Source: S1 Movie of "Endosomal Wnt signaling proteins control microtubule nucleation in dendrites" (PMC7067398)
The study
The authors ask how microtubule nucleation sites are positioned in Drosophila neurons, mostly in dendrites of living larvae, and test candidate proteins including Axin, a scaffold protein of the Wnt signalling pathway.

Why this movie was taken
Earlier work in cultured mammalian cells and mouse oocytes linked Axin to centrosomes, so the authors looked at Axin in dividing fly cells. Whole live first-instar larvae were mounted and one brain lobe was filmed by confocal microscopy (60x oil objective). The pan-neuronal driver elav-Gal4 expresses UAS-Axin-GFP (green) and UAS-EB1-RFP (red; EB1 binds growing microtubule plus ends). No mutation or drug treatment is mentioned. Single merged panel. Neuroblasts were recognised by their large size relative to surrounding cells and by a star-like EB1 pattern around spindle poles. In the matching figure stills, white arrows mark centrosomes, identified as the sites where EB1 comets start; the movie caption does not explain its own arrow. One image per second, printed clock 0 to 349 sec. Scale bar 10 µm.

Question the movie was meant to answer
Where is Axin in a dividing neuroblast, relative to EB1, and does its distribution change over time?

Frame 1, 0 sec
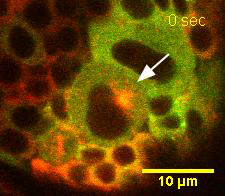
This is a living larval brain lobe, where neuroblasts, the large neural stem cells, lie among smaller cells, probably ganglion mother cells and neurons. A neuroblast normally divides asymmetrically, renewing itself and budding off a small daughter. Its centrosomes nucleate the microtubules that build the spindle, and EB1-RFP rides the growing plus ends, so a concentration of EB1 marks where new microtubules are emerging. Axin is best known as a Wnt-pathway scaffold; the movie asks whether Axin-GFP also gathers at these nucleation sites, and whether that changes through division.

The central neuroblast, about 10 µm across, has probably not yet broken down its nuclear envelope: its large nucleus still excludes both proteins, and no bipolar spindle is visible. It is most likely in late interphase or prophase. EB1 is concentrated beside the nucleus, in a dent in its outline, as expected of an active centrosome with its aster pressed against the envelope. Fly neuroblasts keep one active centrosome through interphase, and the other matures in prophase (PMC7433902), so a second here could be weak or outside this optical section. Most Axin is spread through the cytoplasm, but a small focus about 1.6 times brighter than the surrounding cytoplasm already sits inside the EB1 aster, so Axin probably gathers at this centrosome. The neighbouring large cell, also probably a neuroblast, has diffuse Axin but no obvious aster in this plane.

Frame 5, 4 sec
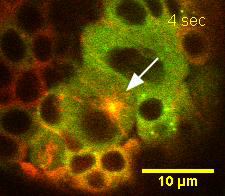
The active centrosome clearly carries Axin as well as EB1: a compact Axin core sits at the centre of the neuroblast's aster. It was already faintly present at 0 sec and reaches about twice the level of the surrounding cytoplasm at 1–4 sec. EB1 bleed-through is an unlikely explanation, because the very bright EB1 at the lobe edge carries proportionally much less Axin signal. The core brightens within a second while nuclear profiles throughout the tissue change, so the focal plane probably moved into the centrosome rather than Axin being recruited in that time.

EB1 radiates from this core, including a streak along the nucleus by 4 sec, consistent with microtubules growing outward over the envelope. The nucleus still excludes most of both proteins; its smaller, softer outline fits a shallower cut, not envelope breakdown.

The adjacent small cell has Axin puncta, perhaps the assemblies that overexpressed Axin is known to form by self-polymerising. Each has a faint matching EB1 spot but no aster. Some EB1 may therefore gather at these assemblies, although spill-over of the strong GFP signal could contribute.

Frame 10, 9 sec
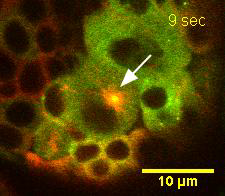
The neuroblast's centrosome stays active without visibly maturing or splitting: Axin and EB1 still share one compact core against the nucleus, and it moves with the surrounding tissue rather than through the cell. Its persistence through these tissue shifts supports a stable centrosomal Axin pool, although the intense EB1 around it still makes Axin's exact share hard to judge.

EB1 around the core is more changeable. The streak along the nucleus fades after 5 sec while the halo shifts shape each second, as expected if EB1 binds plus ends only briefly while they grow; microtubules leaving the focal plane would look similar. The nucleus still excludes most of both proteins and no second pole appears, so there is no sign of mitotic entry.

A small round neighbour, by contrast, holds a central EB1 band and shows no clear nucleus, so it may be in mitosis, with Axin diffuse in this plane. The Axin puncta in the other small cell become less prominent as its profile changes, so focus, not disassembly, probably explains it.

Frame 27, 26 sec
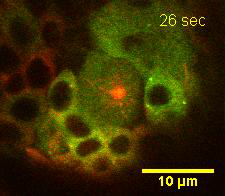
The neuroblast is probably entering mitosis. Its nucleus loses contrast between 9 and 18 sec and can no longer be made out at 26 sec, as expected if the envelope becomes leaky and cytoplasmic Axin and EB1 flood in. A focus shift contributes, since neighbouring nuclei also change size. But at 23 sec several neighbours look much as they did at 9 sec while this nucleus stays faint, which favours envelope breakdown without proving it. No second pole or spindle is visible.

The centrosome keeps nucleating: EB1 still radiates from it, with short streaks around it at 26 sec. Axin stays in its core throughout, bright at 20 sec and weaker at 26 sec, when it is still about 1.5 times the cytoplasmic level. With the tissue refocusing, the plane has probably moved partly out of a small Axin core that sits inside a wider EB1 aster. Bright EB1 with so little Axin around the core further argues against bleed-through.

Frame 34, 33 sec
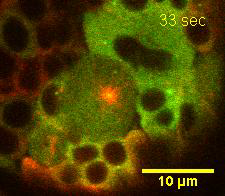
The neuroblast's centrosome keeps its Axin: the small core inside the EB1 aster is sharp again from about 30 sec and lasts to 33 sec, at about 1.8 times the cytoplasmic level, so its weakening around 26 sec was most likely a focus effect. The whole tissue dims at 28 sec and then refocuses, which explains the speed of this return better than new recruitment does. EB1 still radiates from the core in short, changing streaks, so nucleation continues.

Mitotic entry now looks more likely. The adjacent large cell regains a sharply excluded, bilobed nucleus, whereas the central neuroblast shows a broad profile filled with both proteins and no clear nucleus. A plane missing the nucleus is still possible, and no second pole or spindle is visible.

The small round cell again shows a narrow EB1 band without a nucleus, probably spindle microtubules, with Axin still diffuse. Another small cell has a faint EB1 spot with an Axin punctum beside its nucleus, possibly a weaker centrosome.

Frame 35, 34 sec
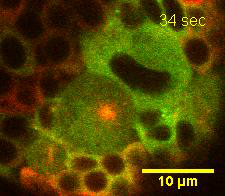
The larva itself probably moved here, since body-wall contractions can push the brain in a live mount. Cells across the lobe shift the same way by roughly 1.5 to 3 µm in a second, and several small nuclei change profile. The neuroblast's centrosome travels about 2 µm with its neighbours, so this is tissue displacement, not spindle-pole migration.

The centrosome still nucleates microtubules: EB1 remains concentrated around it. Its Axin core persists as a compact spot, about 1.5 times the cytoplasmic level against 1.8 at 33 sec, a drop most likely due to the shift in plane rather than dispersal in one second. No nucleus or second pole appears in the neuroblast, while the adjacent large cell's nucleus still excludes both proteins sharply, so mitotic entry remains probable but unproven.

Axin puncta beside the small paired nuclei now resolve into a cluster with only faint matching EB1 and no aster, so such assemblies are not strong nucleation sites here. The small round cell's EB1 band persists, though more broken.

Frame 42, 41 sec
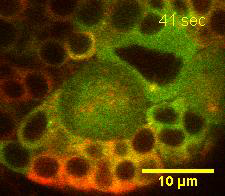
The central neuroblast is probably in mitosis with two spindle poles, supporting the mitotic entry suspected earlier. Its first aster, still radiating EB1 streaks at 35–36 sec, breaks into patches at 37 sec as body movement changes the plane, and a second EB1 focus appears about 4 µm away across the cell centre. Both are in view together at 37–38 sec, the second alone is strong at 39–40 sec, and both return as patches at 41 sec. Two coexisting sites exclude one centrosome crossing the cell and fit a tilted spindle with poles at different depths. The central zone around them also holds Axin, perhaps the spindle region, with no excluded nucleus. A tiny Axin point at the second focus at 40 sec hints that this pole carries Axin too, but it is seen only once; the first pole's Axin core is out of focus by 37 sec.

The adjacent large cell is still in interphase or prophase, with a sharply excluded nucleus. From 38 sec a compact spot containing both Axin and EB1 sits at its nuclear tip, probably its centrosome, which earlier planes missed. Axin may thus occupy centrosomes before spindle assembly. A third large cell beside it shows EB1 haze without a clear nucleus and may also be dividing.

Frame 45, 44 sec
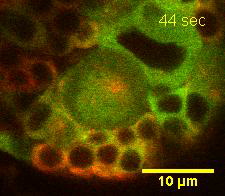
The central neuroblast keeps a strong site of microtubule growth, probably a spindle pole returning to focus. EB1, scattered in patches at 41 sec, builds over three seconds into one dominant patch about 2 µm wide on the side toward the adjacent large cell, while the other patches fade. The body is still moving: neighbours shift about 1.5 µm and their nuclei change profile, and this patch moves with them. Refocusing therefore explains its brightening better than a burst of nucleation. A tilted spindle still fits, but no second pole or spindle axis is visible here.

Axin forms no distinct core in this EB1 patch; the plane may miss a small core. It fills the cell's central zone more than its rim, perhaps because membranes around the spindle leave more room for soluble proteins there.

The adjacent cell's Axin-containing spot is gone by 43 sec, most likely out of focus, since its nucleus still excludes both proteins. The third large cell keeps an EB1 focus without clear Axin enrichment.

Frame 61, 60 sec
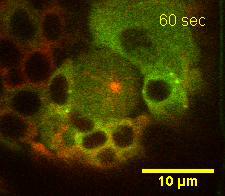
The central neuroblast's spindle pole is now a sustained microtubule-nucleating centre, seen in a rounded cell with no excluded nucleus, which strengthens the case for mitosis. From 47 to 57 sec, while the tissue stays fairly still, EB1 forms a star about 2 µm wide whose rays change, including one extending toward the small cells by 57 sec. Microtubules are probably growing and shrinking around a stable centrosome. At 60 sec the focus is more compact and faint thin streaks reach outward, probably astral microtubules probing toward the cortex. The cell and the adjacent large nucleus both shrink in profile then, so a shallower plane explains the smaller star better than lost nucleation.

Axin persists at this pole: a compact core is visible from 47 to 57 sec, at about 1.7 times the cytoplasmic level, and is weaker but present at 60 sec. Most Axin remains diffuse. No second pole shares this plane.

The small round cell keeps its EB1 band without a nucleus, most likely a spindle, and shows no clear Axin focus there. Axin puncta in the small cell on the opposite side have faint matching EB1 spots but no asters.

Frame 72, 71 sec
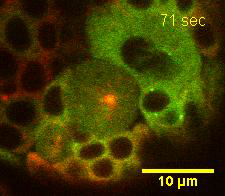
The neuroblast is holding a stable spindle pole that keeps nucleating microtubules, with no visible progress toward anaphase or cytokinesis. EB1 rays around the pole change from frame to frame, with one short extension pointing away from the core at 71 sec, while the focus itself moves only with its neighbours. From 67 sec the adjacent large nucleus regains its long, bilobed profile, so the plane has returned to roughly the level of 33 sec. Even here the neuroblast has a large, round outline and no excluded nucleus, which strengthens the case that its envelope has opened. The pole lies near the middle of this outline with no partner in view, so the spindle is probably steeply tilted and seen almost end-on.

Axin is again detectable in the core, more convincingly than at 60 sec, so focus probably explained its weakness there; most Axin remains diffuse. The small round cell keeps its EB1 band, which breaks up and re-forms without lengthening, consistent with a spindle before anaphase, and still has no clear Axin focus.

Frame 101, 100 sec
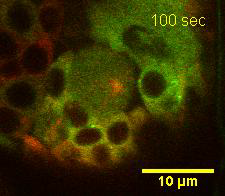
The neuroblast is still held before anaphase: its one visible spindle pole keeps nucleating microtubules, and the cell neither elongates nor furrows. At 76–81 sec EB1 rays fan mostly toward the cell interior instead of spreading evenly. They are probably microtubules growing into the spindle, which would put the unseen partner pole across the cell at another depth.

The pole moves toward the adjacent small cell, mostly after 81 sec. Set against the surrounding cells in similar focal planes, it has shifted by about 1 µm since 57–77 sec, so slow pole movement or spindle rotation is likely, although a slightly different section could contribute.

Axin stays in the pole's core and follows the same focus changes: not resolved at 90 sec, compact again at 95 sec and weaker but still distinct at 100 sec. That argues against lasting loss from the centrosome. The small round cell's EB1 band becomes branched and patchy, without separating poles. Axin puncta in the small cell keep faint matching EB1 spots without asters.

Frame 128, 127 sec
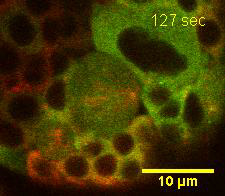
The neuroblast now reveals an organised mitotic spindle, the strongest evidence yet that it is dividing. At 118 sec EB1 forms curved tracks that converge on the pole beside the adjacent small cell and fan several micrometres across the cell interior, as expected of microtubules growing into spindle fibres. At 122 and 127 sec only parts remain in view. The spindle now lies at least partly in this plane.

The pole sits closer to the cortex, about 1 µm away versus 2.5–3 µm at 100 sec. Compared with 71 sec, in similar planes of the surrounding tissue, it has travelled about 2.4 µm toward this side of the cell. The steeply tilted spindle has therefore probably swung toward the plane, its elongation perhaps helping, rather than merely coming into focus. The cell stays round, without a furrow or a resolved second pole, so anaphase is not established.

Axin remains at the pole as a small core, clearest at 118 sec at about 1.6 times the cytoplasmic level, but does not visibly concentrate along the fibres; most remains diffuse.

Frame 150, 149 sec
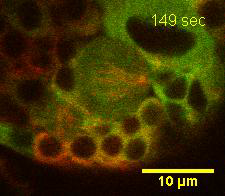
The neuroblast is maintaining a working spindle, probably in prometaphase or metaphase, rather than starting to divide in two. Its pole by the small cells stays about 1 µm from the cortex, while EB1 between pole and cell centre changes from broken patches to several fibre-like tracks, clearest at 149 sec and reaching about 6 µm inward. Growing plus ends probably keep renewing the spindle fibres, although better alignment with the plane could also make them clearer. The cell neither lengthens nor furrows, and no second pole is resolved. The roughly 2.5 µm jump by 149 sec is shared by neighbours, so it is body movement.

A small Axin core persists at the pole, at about 1.4 times the cytoplasmic level and therefore weaker than around 70 sec, while EB1 dominates there and Axin shows no clear enrichment along the fibres. The adjacent large cell again shows a compact mixed Axin and EB1 spot near its nucleus at 134 sec, supporting a centrosome there.

The small round cell's EB1 band becomes wedge-like, then patchy, without separating poles; changing focus is likely.

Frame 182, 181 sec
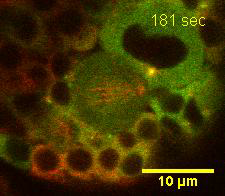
The neuroblast is holding its spindle without entering anaphase. EB1 tracks converge on the pole near the small cells and are clear at 154 sec, blurred around 165–176 sec and distinct again at 181 sec, reaching about 7 µm inward. Microtubule plus ends probably keep growing within a spindle of steady length. The pole remains about 1 µm from the cortex, and the cell stays round, with no furrow or resolved second pole.

The adjacent large cell, its nucleus still intact, now shows Axin at its centrosome most convincingly: from 165 sec a compact spot rich in Axin and EB1 sits by its nucleus and survives the body shift at 181 sec. Better focus probably explains its brightening, though centrosome maturation is possible. The mitotic pole keeps a weak Axin core, clearest at 154 sec, averaging about 1.3 times the cytoplasmic level against about 2 in the neighbour. Axin may therefore decline, without vanishing, at centrosomes during mitosis, but this neighbour also contains more Axin overall and the two centrosomes may differ in focus.

The small round cell's EB1 briefly forms paired, converging strands, supporting a spindle, without separating poles.

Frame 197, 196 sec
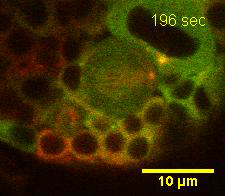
The neuroblast still holds its spindle before anaphase. EB1 tracks keep converging on the pole beside the small cells, and they blur by 196 sec while the pole stays compact. The pole keeps its distance of about 3 µm from the adjacent cell's centrosome although the tissue drifts, so it is anchored rather than migrating. At 184 and 194 sec EB1 also spreads along the nearby cortex, probably on astral microtubules, which in other neuroblasts help position the spindle. The cell stays round, with no furrow or resolved second pole.

The adjacent large cell's centrosome keeps its Axin and EB1 beside an intact nucleus, though the spot broadens and dims slightly as the nuclear profile narrows, so focus is the likely cause. The mitotic pole also retains Axin, as a small core clear at 190 sec and about 1.5 times the cytoplasmic level, against 2.1–2.3 in the neighbour. The difference in Axin persists, but its link to mitosis is unproven.

In the small round cell, EB1 changes from a band to paired patches, then briefly a ring at 194 sec, probably a spindle cut at changing angles; no sustained pole separation follows.

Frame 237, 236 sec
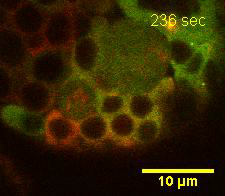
The neuroblast probably still holds its spindle, which is leaving the imaging plane rather than disassembling. EB1 tracks converge on the pole near the small cells through 216 sec, become patchier at 223 sec and fade to little more than the pole at 229 sec. By 236 sec only a loose EB1 patch remains near the cortex, but several neighbouring nuclei have widened or changed profile too, so a tissue shift fits better than spindle breakdown. The cell stays round, without a furrow, although anaphase outside this plane cannot be excluded.

The mitotic pole now shows its Axin core more clearly, from 205 to about 233 sec, at about 1.6 times the cytoplasmic level, so spindle assembly has not stripped Axin from this centrosome. The adjacent large cell's centrosome weakens around 229 sec, then is compact and rich in both proteins at 236 sec. In the duller frames, 209–223 sec, it reaches only about 1.7–1.8, so the contrast between the two centrosomes narrows.

Small Axin puncta among the small cells at 236 sec have matching faint EB1 spots. In the small round cell, EB1 goes from a compact patch at 223 sec to separate strands at 236 sec, consistent with a spindle cut differently, without clear pole separation.

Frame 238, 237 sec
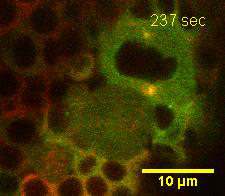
The larva has probably contracted its body, carrying the brain about 9 µm in one second. The small nuclei, the central neuroblast and the neighbouring centrosome all travel together, so no spindle or centrosome has migrated. Several nuclear profiles shrink, so depth changed slightly too.

The move brings the adjacent large cell into view, with its bilobed nucleus still excluding both proteins. Its familiar centrosome remains compact and rich in Axin and EB1 against the nucleus. A fainter spot with both signals now lies across the nucleus, nearly 8 µm away, where the tissue was outside the field a second earlier. It may be this cell's second centrosome, weaker or less well focused. Two separated centrosomes around an intact nucleus would suit prophase, but one frame cannot establish that.

The central neuroblast stays round and unfurrowed, with diffuse Axin. Its pole is reduced to a faint EB1 haze, most likely from the plane shift, so its mitotic stage cannot be judged here. EB1 in the small round cell also blurs into patches.

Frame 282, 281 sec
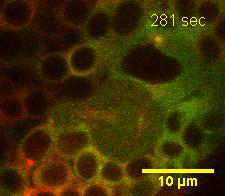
The neuroblast is now probably in asymmetric cytokinesis. From 238 sec it has a tapered extension on the side away from the neighbouring large cell and spans about 15 µm, against 12 µm at 237 sec. So much lengthening in one second, while the neighbour's nuclear profile changes, was mostly revealed by refocusing, so anaphase had probably begun out of plane. At 244 sec EB1 patches lie near both ends, about 12 µm apart, as expected of separated poles. From 259 to 281 sec a waist develops between a broad round lobe and a much smaller one, while nearby nuclei keep similar profiles, which favours actomyosin furrowing over refocusing. The small lobe is the likely ganglion mother cell.

EB1 forms a faint band running from the waist into the large lobe, perhaps central-spindle microtubules, and a compact aster deeper in that lobe. Axin sits at this aster as a small sharp core, about 1.6 times the cytoplasmic level from 242 to 259 sec and weaker but visible at 281 sec. The centrosome kept by the neuroblast thus still carries Axin during division. A spot at the small lobe's tip cannot be separated from its neighbours. Axin shows no clear enrichment on the band.

The adjacent large cell shows Axin and EB1 together at two sites about 7.5 µm apart across its intact nucleus at 266 sec. They vary with focus, but their recurrence strengthens the case for two separated centrosomes, as in prophase.

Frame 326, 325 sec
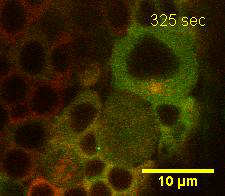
The neuroblast is probably completing its asymmetric division. Through 318 sec the small lobe becomes rounder and more clearly set off by the waist, as expected if the actomyosin ring is still tightening, although the change is modest and separation is not shown. EB1 persists as a band from the waist into the large lobe, consistent with central-spindle microtubules, and as an elongated patch near the opposite side, probably the remaining aster. The aster's Axin core is now only intermittent, still seen at 299 sec but not in most frames, so it is fading or drifting out of focus as the aster spreads. Elsewhere Axin is diffuse in both lobes.

By 325 sec body movement has changed the plane. The neuroblast is a round profile without daughter, EB1 band or clear nucleus, so this frame cannot show whether cytokinesis has finished.

The adjacent large cell keeps an intact nucleus. Its far-side centrosome, visible through 310 sec, leaves focus by 318 sec; at 325 sec the one facing the neuroblast has strong EB1, with EB1 streaks around it, and a modest Axin focus. Both therefore carry Axin across the nucleus, supporting prophase.

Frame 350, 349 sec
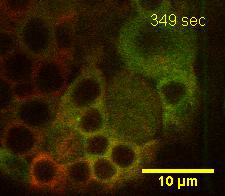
The neuroblast is still in late cytokinesis, with its two daughters probably linked by a microtubule bridge. The small lobe, lost from view at 325 sec, is back by 329 sec, so the body had only shifted. EB1 now lies on both sides of the waist, extending my earlier description of a band running only into the large lobe. Its two patches at 329–333 sec, and again at 341 sec, fit central-spindle microtubules being pinched between the daughters.

From 333 sec a zone in the large lobe begins to lose Axin, and by 337–341 sec it is a round area about 4 µm wide, holding roughly a quarter less Axin than the surrounding cytoplasm and somewhat less EB1, with EB1 curving around it. The neuroblast is probably rebuilding its nucleus, whose new envelope would shut both proteins out, although the contrast is far weaker than in the intact nucleus next door. From 345 sec the plane shifts again, and by 349 sec only the round large profile remains, so abscission is not shown.

Axin is otherwise diffuse in both daughters, with no centrosomal focus evident. The adjacent large cell keeps EB1 and a modest Axin focus at its centrosome through 345 sec, before both centrosome and nucleus blur together.

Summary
In this larval brain, a neuroblast uses centrosomal microtubules to build a spindle and divide asymmetrically, renewing itself and budding off a smaller cell. At 0–9 sec one active centrosome sat against its nucleus, with EB1-RFP marking growing plus ends around a small Axin core. Excluded nuclear space was lost by 26–34 sec, probably through envelope breakdown, and two EB1 foci about 4 µm apart shared the cell at 37–41 sec. Between about 71 and 118 sec one pole moved some 2.4 µm toward the cortex, and EB1 tracks converging on it showed an organised spindle from 118 to about 216 sec. A lengthened, tapered cell came into view at 238 sec; anaphase onset was not seen. From 259 sec a waist separated a large lobe from a small one, probably the ganglion mother cell, with EB1 around it fitting a central spindle. At 337–341 sec both proteins were partly excluded from a round zone in the large lobe, probably a re-forming nucleus. Abscission was not shown. The neighbouring large cell kept its nucleus throughout, with Axin and EB1 at its centrosomes. Body movements repeatedly changed the plane.

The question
Axin is mostly diffuse in the cytoplasm, but a small Axin core sits inside the EB1 aster at the neuroblast's centrosome before spindle assembly and stays there through most of division. It measures about 1.8–2 times the cytoplasmic level at 1–33 sec, 1.7 at 47–71 sec, 1.3–1.4 at 104–182 sec, and 1.5–1.6 from 183 to about 260 sec, when the cell is already elongated. It becomes intermittent after about 281 sec. Axin does not clearly follow spindle fibres or the cytokinetic band. So Axin marks the centrosome before and during mitosis, probably at a lower level in the middle. In mammalian cells, PLK1 lowers Axin's overlap with γ-tubulin at centrosomes (PMC3498349), so a partial fall is plausible, but focus shifts and one cell prevent proof. The neighbour's centrosome is richer, about 2 times its cytoplasm when sharp, but that cell also expresses more Axin. Separate channels and z-stacks are needed.

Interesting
Axin puncta in small cells beside the neuroblast have faint matching EB1 spots (for example 4, 60, 190 sec), but no asters. Some EB1, and perhaps weak nucleation, may occur on Axin assemblies. I am confident that the spots coincide, less that the EB1 signal is real, because strong GFP could spill over. Single-labelled controls, a polymerisation-dead Axin and a γ-tubulin marker would test it.

The neighbouring large cell shows Axin and EB1 at two sites about 7.5 µm apart across an intact nucleus (237, 266 sec), the second one fainter at 237 sec. These could be separated prophase centrosomes carrying unequal Axin. I am fairly confident that there are two, less that their Axin differs. A centriole marker, volume imaging and following the cell into mitosis would show whether Axin differs between mother and daughter centrosomes.

The small round cell keeps a band or patches of EB1 without a clear nucleus and without visible pole separation, while the neuroblast reaches cytokinesis. It may be a slow or delayed mitosis, but a tilted spindle is possible. My confidence is low. Histone and tubulin markers, with and without Axin overexpression, would test it.

